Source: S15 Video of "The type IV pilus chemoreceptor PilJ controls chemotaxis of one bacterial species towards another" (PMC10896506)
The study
The authors alter genes of the Pil-Chp pathway, a putative chemosensory system for pilus-based twitching motility, and film how P. aeruginosa behaves alone or near Staphylococcus aureus, which secretes peptides.

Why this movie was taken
PilJ is the pathway's putative chemoreceptor. Here a predicted methylation site in its cytoplasmic part is changed (Q412A, E413A). The strain also lacks flgK (flagellar hook), so it cannot use flagella; this is a control for the same pilJ mutant with flagella intact. It is cocultured with wild-type S. aureus (cocci) between a coverslip and an agarose pad. Single panel, phase contrast, 100x oil objective, no fluorescent marker; bacteria appear dark. Species are not labelled in the frames. Caption: starts one hour after inoculation, lasts 3.5 h, acquired every 1 s, every 40th frame shown. Printed clock runs 1:10:00 to 4:29:38 (apparently h:min:s); its span over 176 frames suggests the intervals are not all 40 s, possibly with longer gaps early on. Scale bar 10 µm.

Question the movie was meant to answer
Without flagella, how do cells of this pilJ mutant move and arrange themselves over time, and how is this related to the position of S. aureus?

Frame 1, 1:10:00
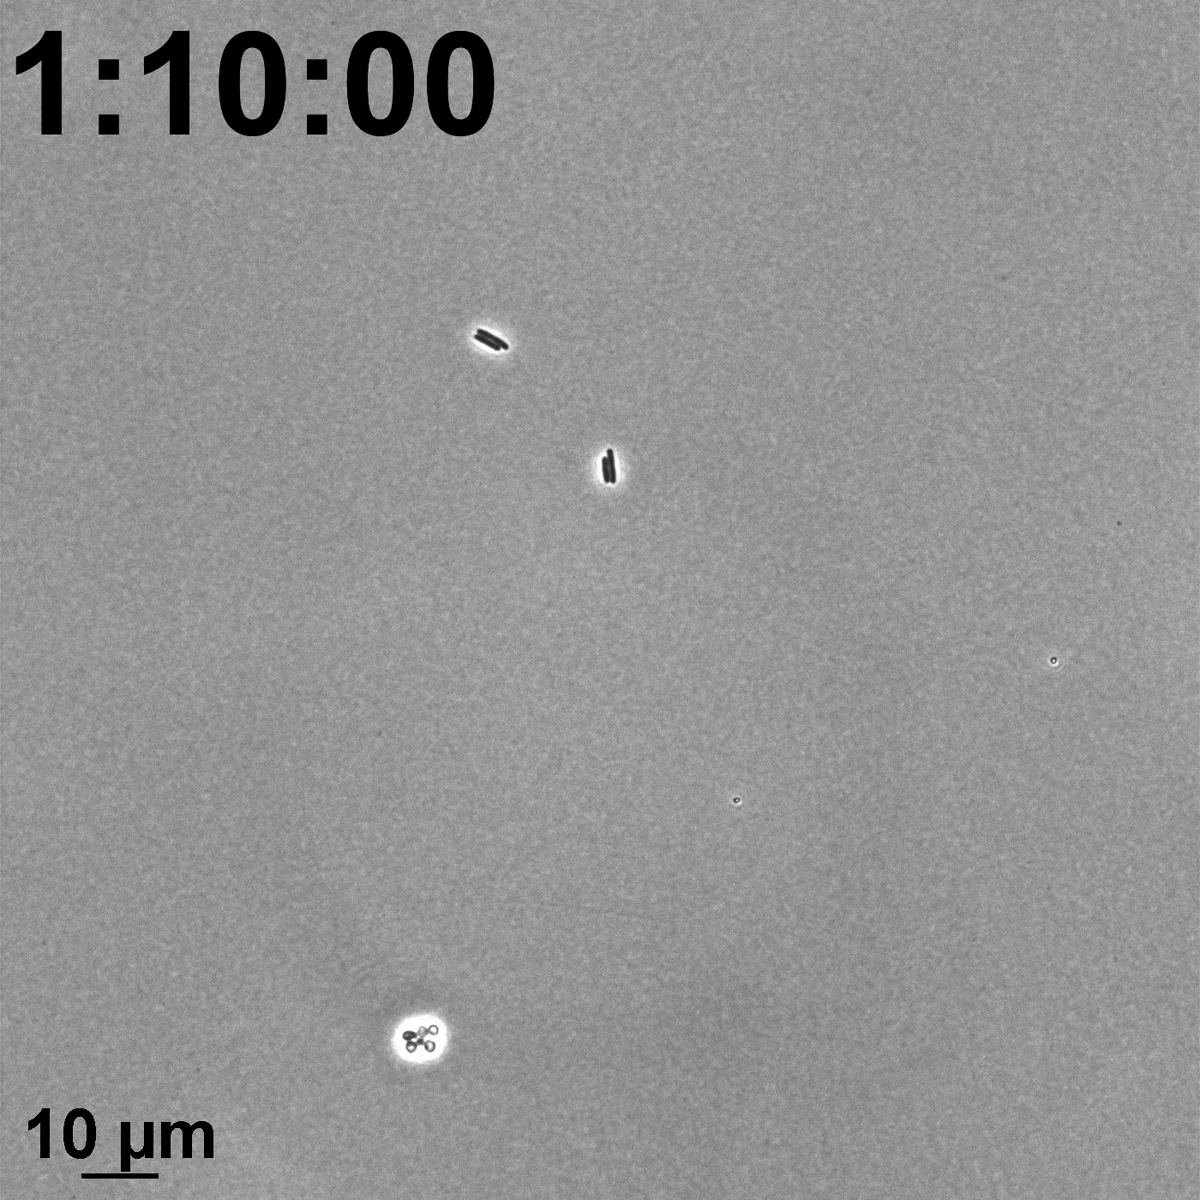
Two bacteria share the space between coverslip and agarose: *P. aeruginosa* rods and *S. aureus* cocci. The rods twitch by extending type IV pili, attaching the tips and retracting them to drag the cell forward. From other work, PilJ signals through the ChpA kinase to the response regulators PilG and PilH, which influence pilus activity, cAMP and reversals. By analogy with other chemoreceptors, methylation should tune PilJ's sensitivity, letting a cell adapt and compare signal over time. Changing Q412 and E413 to alanine probably disturbs that tuning at one site. Because loss of FlgK removes flagellar propulsion, directed travel across this surface should depend on pili. The test is whether the mutants bias their movement toward a source of secreted staphylococcal peptides.

At 1:10:00 the community is still sparse. Two pairs of rods lie about 20 µm apart, each pair side by side and probably sisters from a recent division, so neither has yet formed a raft. Judged by their round shape, about half a dozen cocci form one compact cluster, as expected when daughters stay attached. This cluster, some 80–90 µm from the rods, is the only evident *S. aureus* colony in view. No rod touches it, and a single frame cannot show whether any is twitching.

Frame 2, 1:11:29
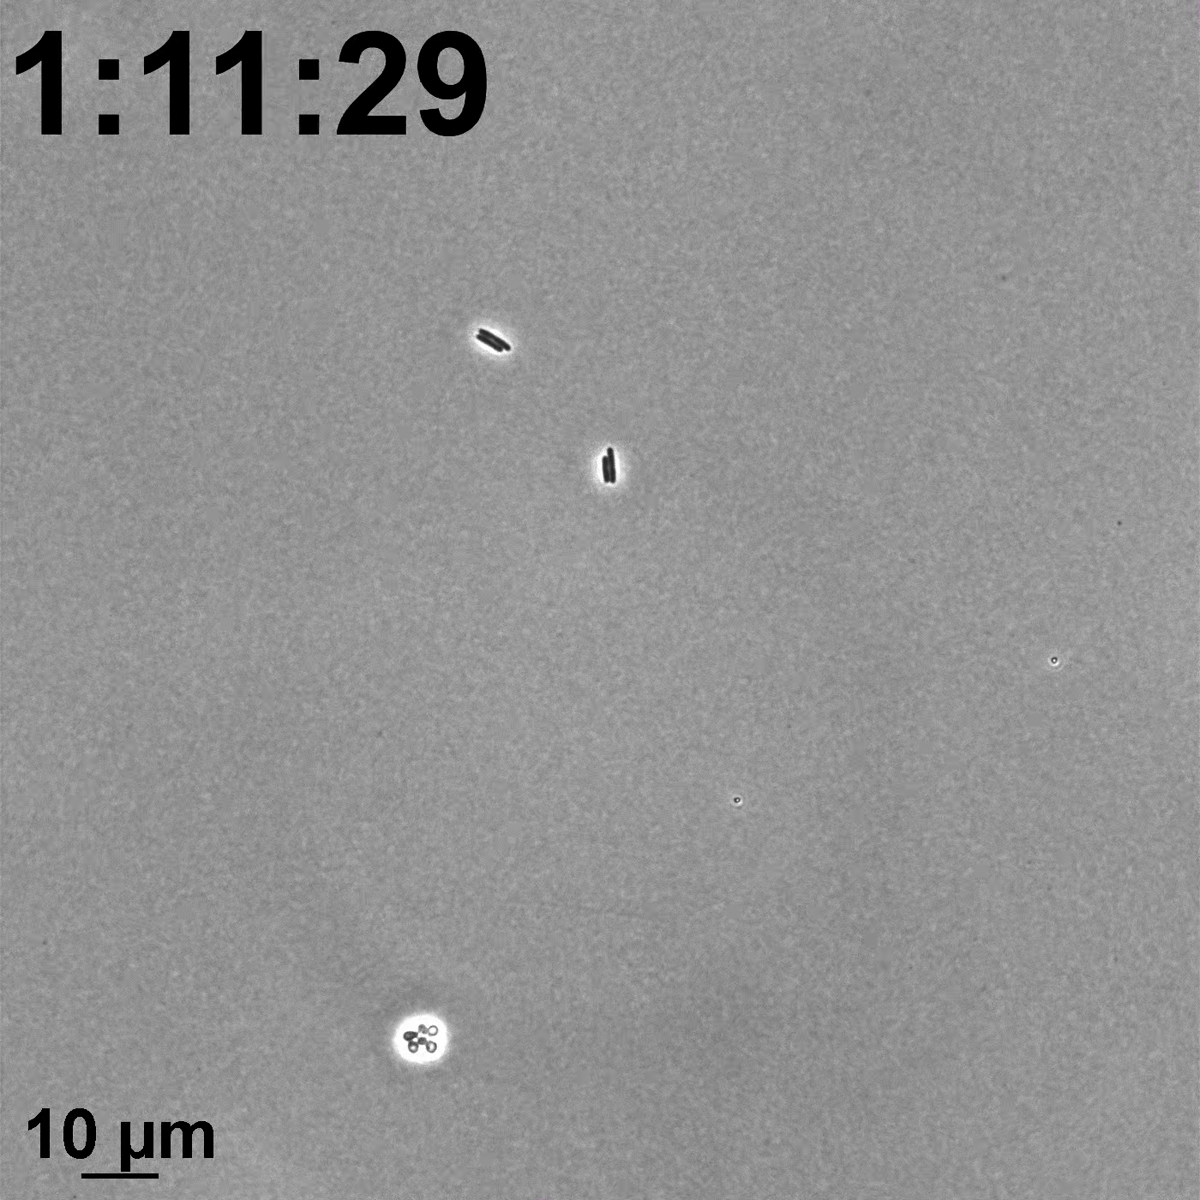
Neither *P. aeruginosa* pair makes any net progress in these 89 s. Each stays side by side, at the same angle, and within a few tenths of a micrometre of its earlier place, a shift too small to separate from stage drift. Twitching cells in other work move at roughly 0.1–1 µm/s, so sustained pilus pulling would have carried them many micrometres. Short back-and-forth pulls between these frames remain possible.

The stillness probably reflects rods early in surface life, with few active pili, or too little signal from a handful of cocci. Diffusion time is an unlikely limit, since small peptides should cross 80–90 µm of agarose within minutes. The mutation cannot be blamed without a comparison strain.

The *S. aureus* cocci remain together. Their slightly altered spacing and contrast could be settling or a focus change, and no division is evident; 89 s is short against either species' generation time.

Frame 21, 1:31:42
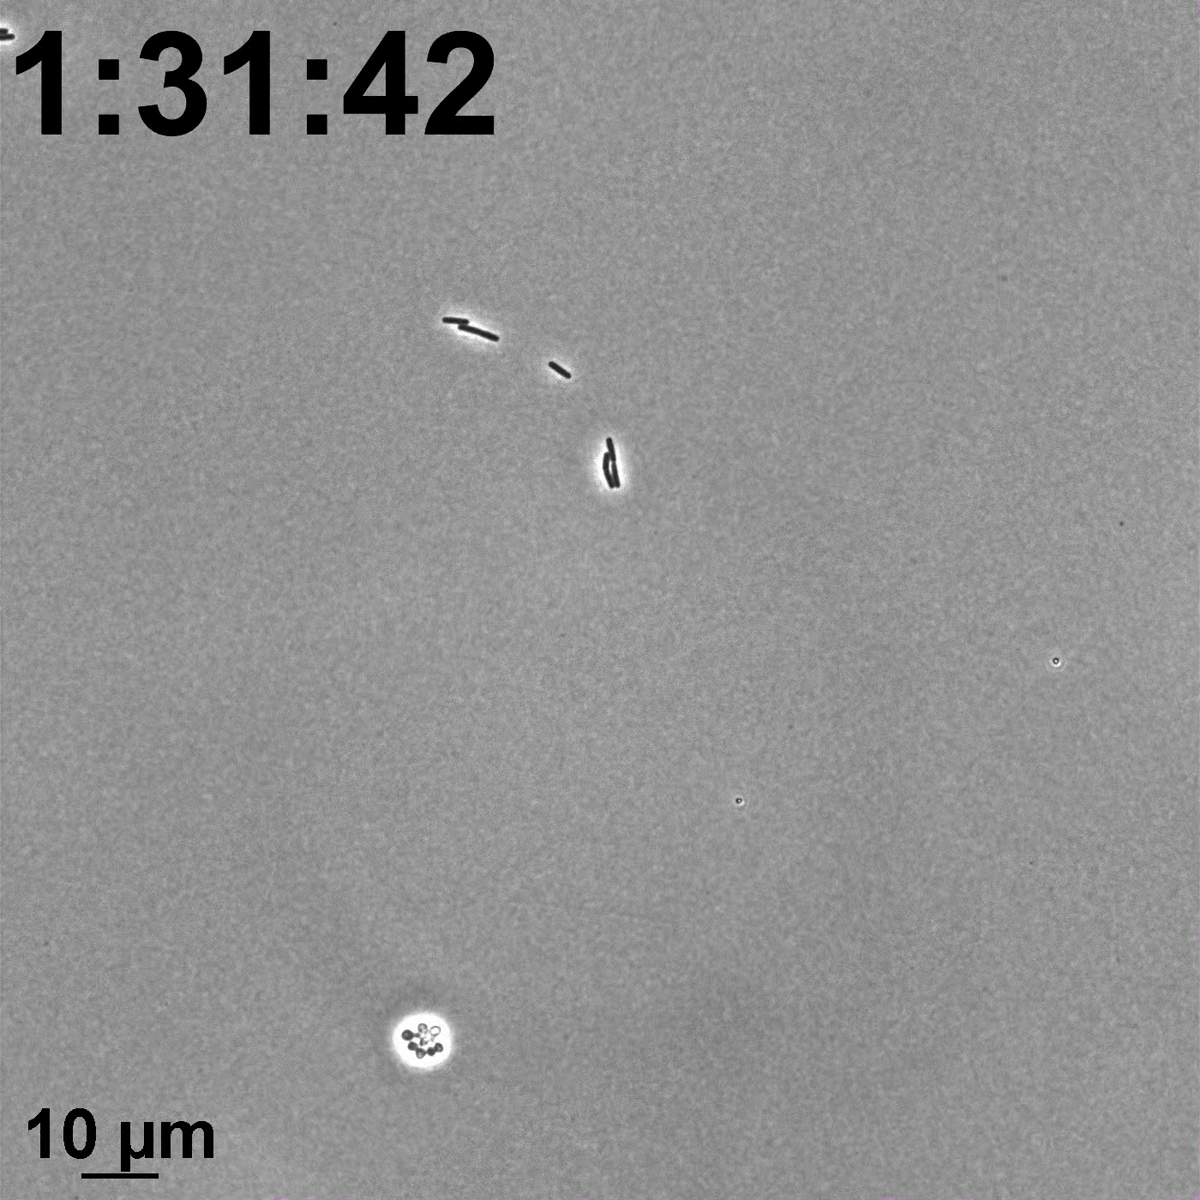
The *P. aeruginosa* cells grow, divide and then begin to travel, so this flagellum-less mutant can still move on the surface, most likely by pili. The upper pair lengthens almost in place until 1:28:44, and one rod appears to divide. By 1:31:42 a short rod, probably a daughter, lies about 10 µm from the pair's old site, while a staggered pair has shifted about 3–4 µm the other way. Growth cannot open such a gap in three minutes, but pilus retraction easily could.

In the lower pair, the rods repeatedly slide past each other and back without leaving, which supports the earlier possibility of short opposing pulls; pole switching or mutual adhesion could explain the lack of net travel.

The separated rod moved along the old cell axis, nearly sideways to the *S. aureus* colony and still about 90 µm from it, so no bias is evident. The cocci increase to roughly nine and stay together, probably slowly enlarging the peptide source.

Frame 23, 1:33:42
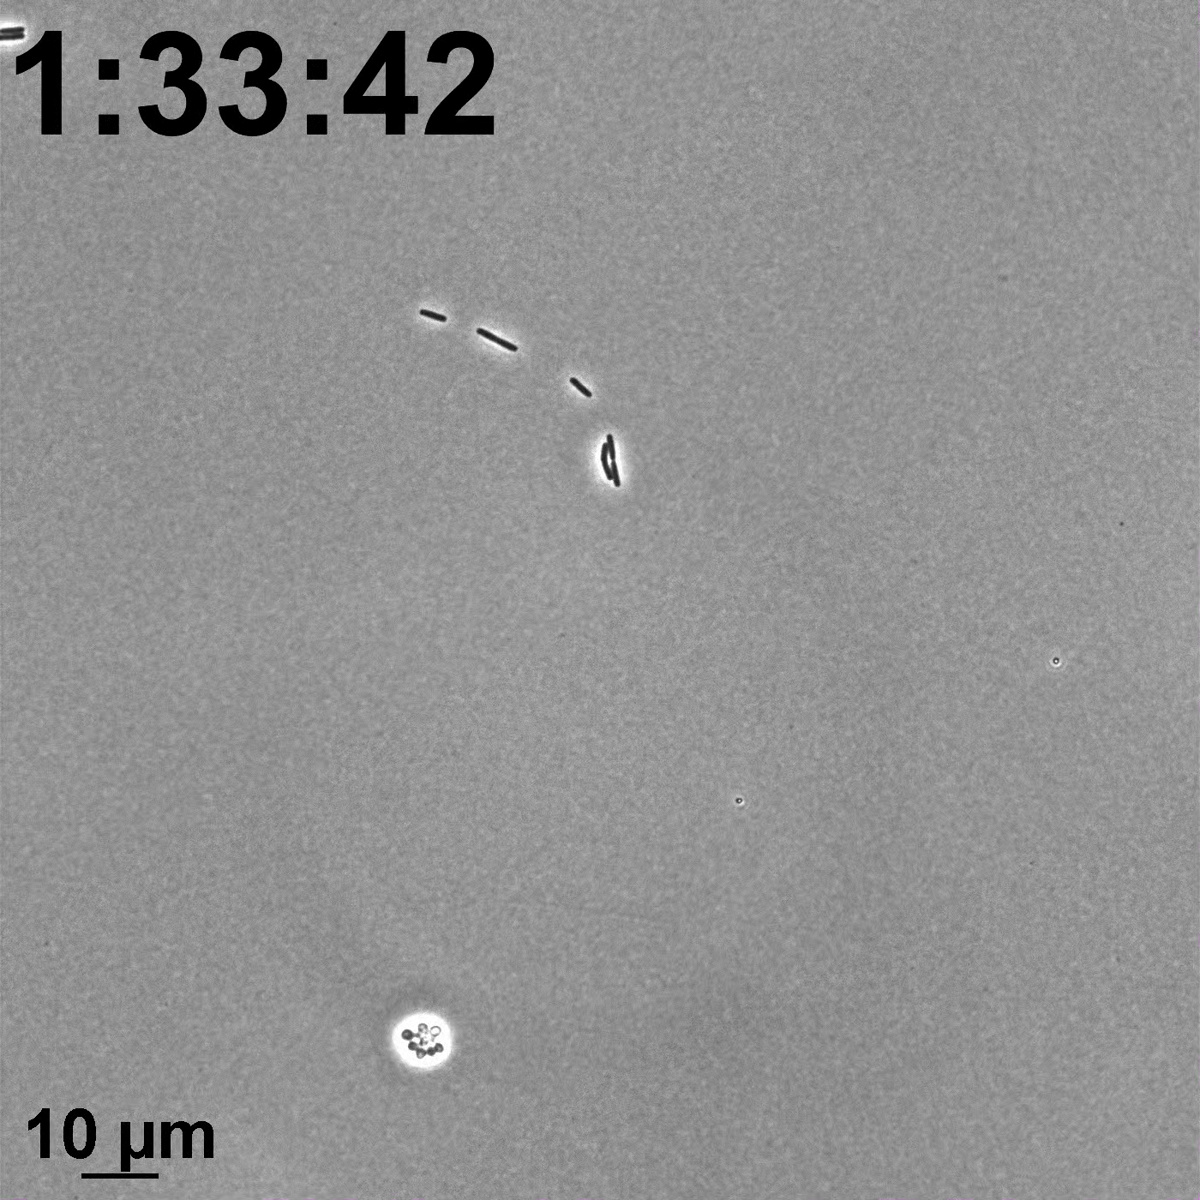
The upper *P. aeruginosa* group disperses into single cells, each moving along its own long axis, as expected when pili pull from a pole. Two short rods of similar length, plausibly the new sisters, head in opposite directions at roughly 1.5–2 µm/min. The longer rod, probably the undivided partner, slides about 2.5 µm away from its short neighbour by 1:32:42, then stops. Growth cannot explain these gaps. The average speed is far below typical twitching speed, and the stop suggests intermittent retraction, with brief pulls separated by pauses or reversals.

No bias toward *S. aureus* is evident: the cells spread mostly across the direction of the colony, still about 90 µm away. One sister approaches the lower pair, but by chance or attraction is unclear. The lower pair slides against itself without leaving, so contact still seems to hold it.

Another side-by-side pair is edging in from beyond the field, so the local population is larger than first noted. The cocci are unchanged.

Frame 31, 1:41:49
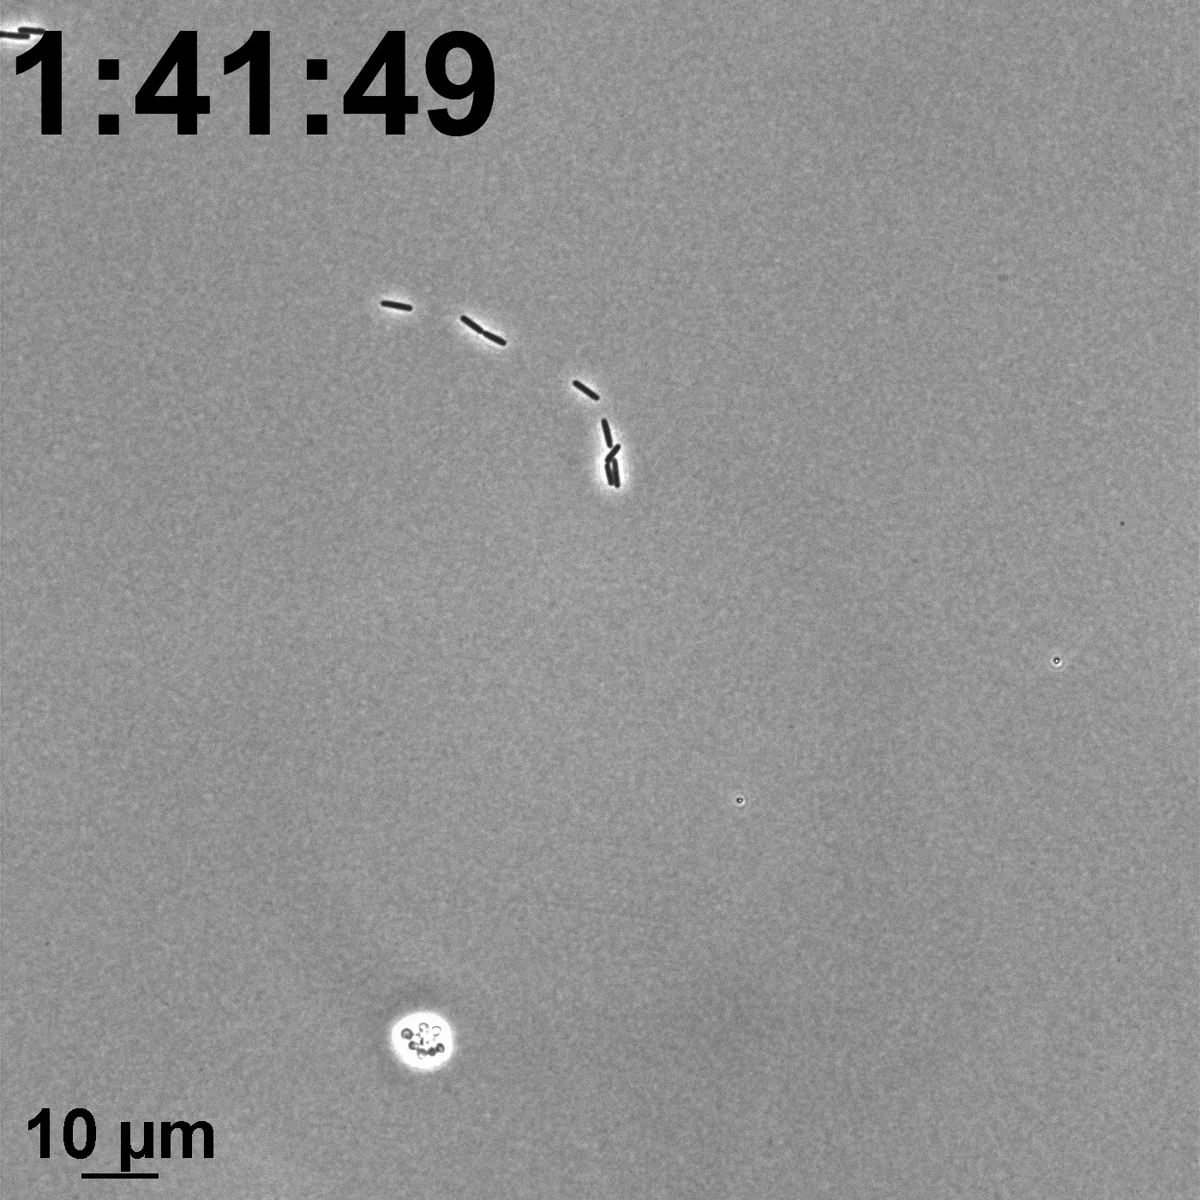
Growth and division now change the *P. aeruginosa* arrangement more than travel does. The long rod of the upper group lengthens from roughly 5.5 to 6.7 µm, then pinches and kinks at midcell, so its daughters are close to separating. The lower pair bows, then resolves into what look like four short rods: both partners have probably divided, with one daughter sliding partly out along the axis while the others stay in contact. Adhesion resisting elongation could explain the bending, with pilus pulling or growth pushing that cell out.

The leading short rod still creeps away from its neighbours, about 5 µm in eight minutes, turning slightly as it goes. That is too far for its own growth, so pili probably still pull, but weakly or intermittently. Its sister elongates yet nearly stalls short of the lower group, which weakens the case for attraction.

No rod approaches *S. aureus*; the mover ends slightly farther away. The cocci show no clear division, and the edge pair slides apart into a stagger.

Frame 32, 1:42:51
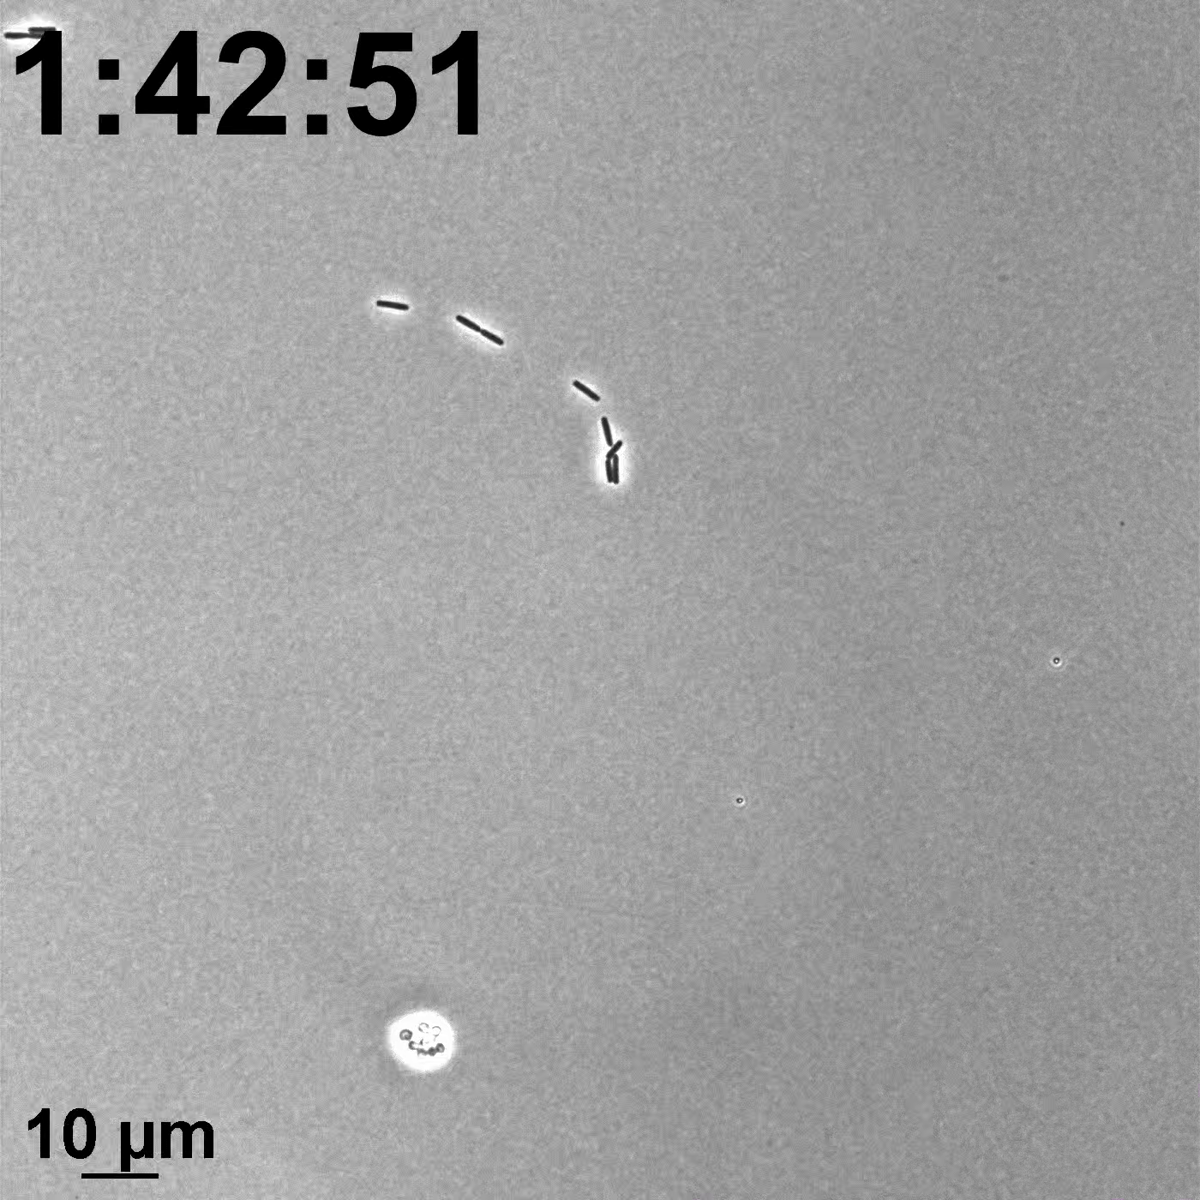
Slow pilus-like movement continues while the long *P. aeruginosa* cell nears the end of division. Its two daughters remain end to end across a sharper constriction, and the kink between them has straightened. A pull from the leading daughter could align them, although relaxation as the septum weakens is also possible.

This pair and the short leading rod each advance about 0.5 µm in 62 s in the same direction, keeping their spacing. Other objects stay put, so this is not stage drift. The leader's pace matches its average over the previous eight minutes, suggesting weak or intermittent retraction rather than long bursts. Independent pulls could produce this parallel motion; one interval cannot show coordination.

The lower group only shifts slightly within itself, while the edge pair slides roughly 1–2 µm farther into view. The upper rods still travel across the direction of *S. aureus*, over 90 µm away, so no bias toward it appears. The cocci show no clear division; the whole field is brighter in this frame, so their stronger halo carries no biology.

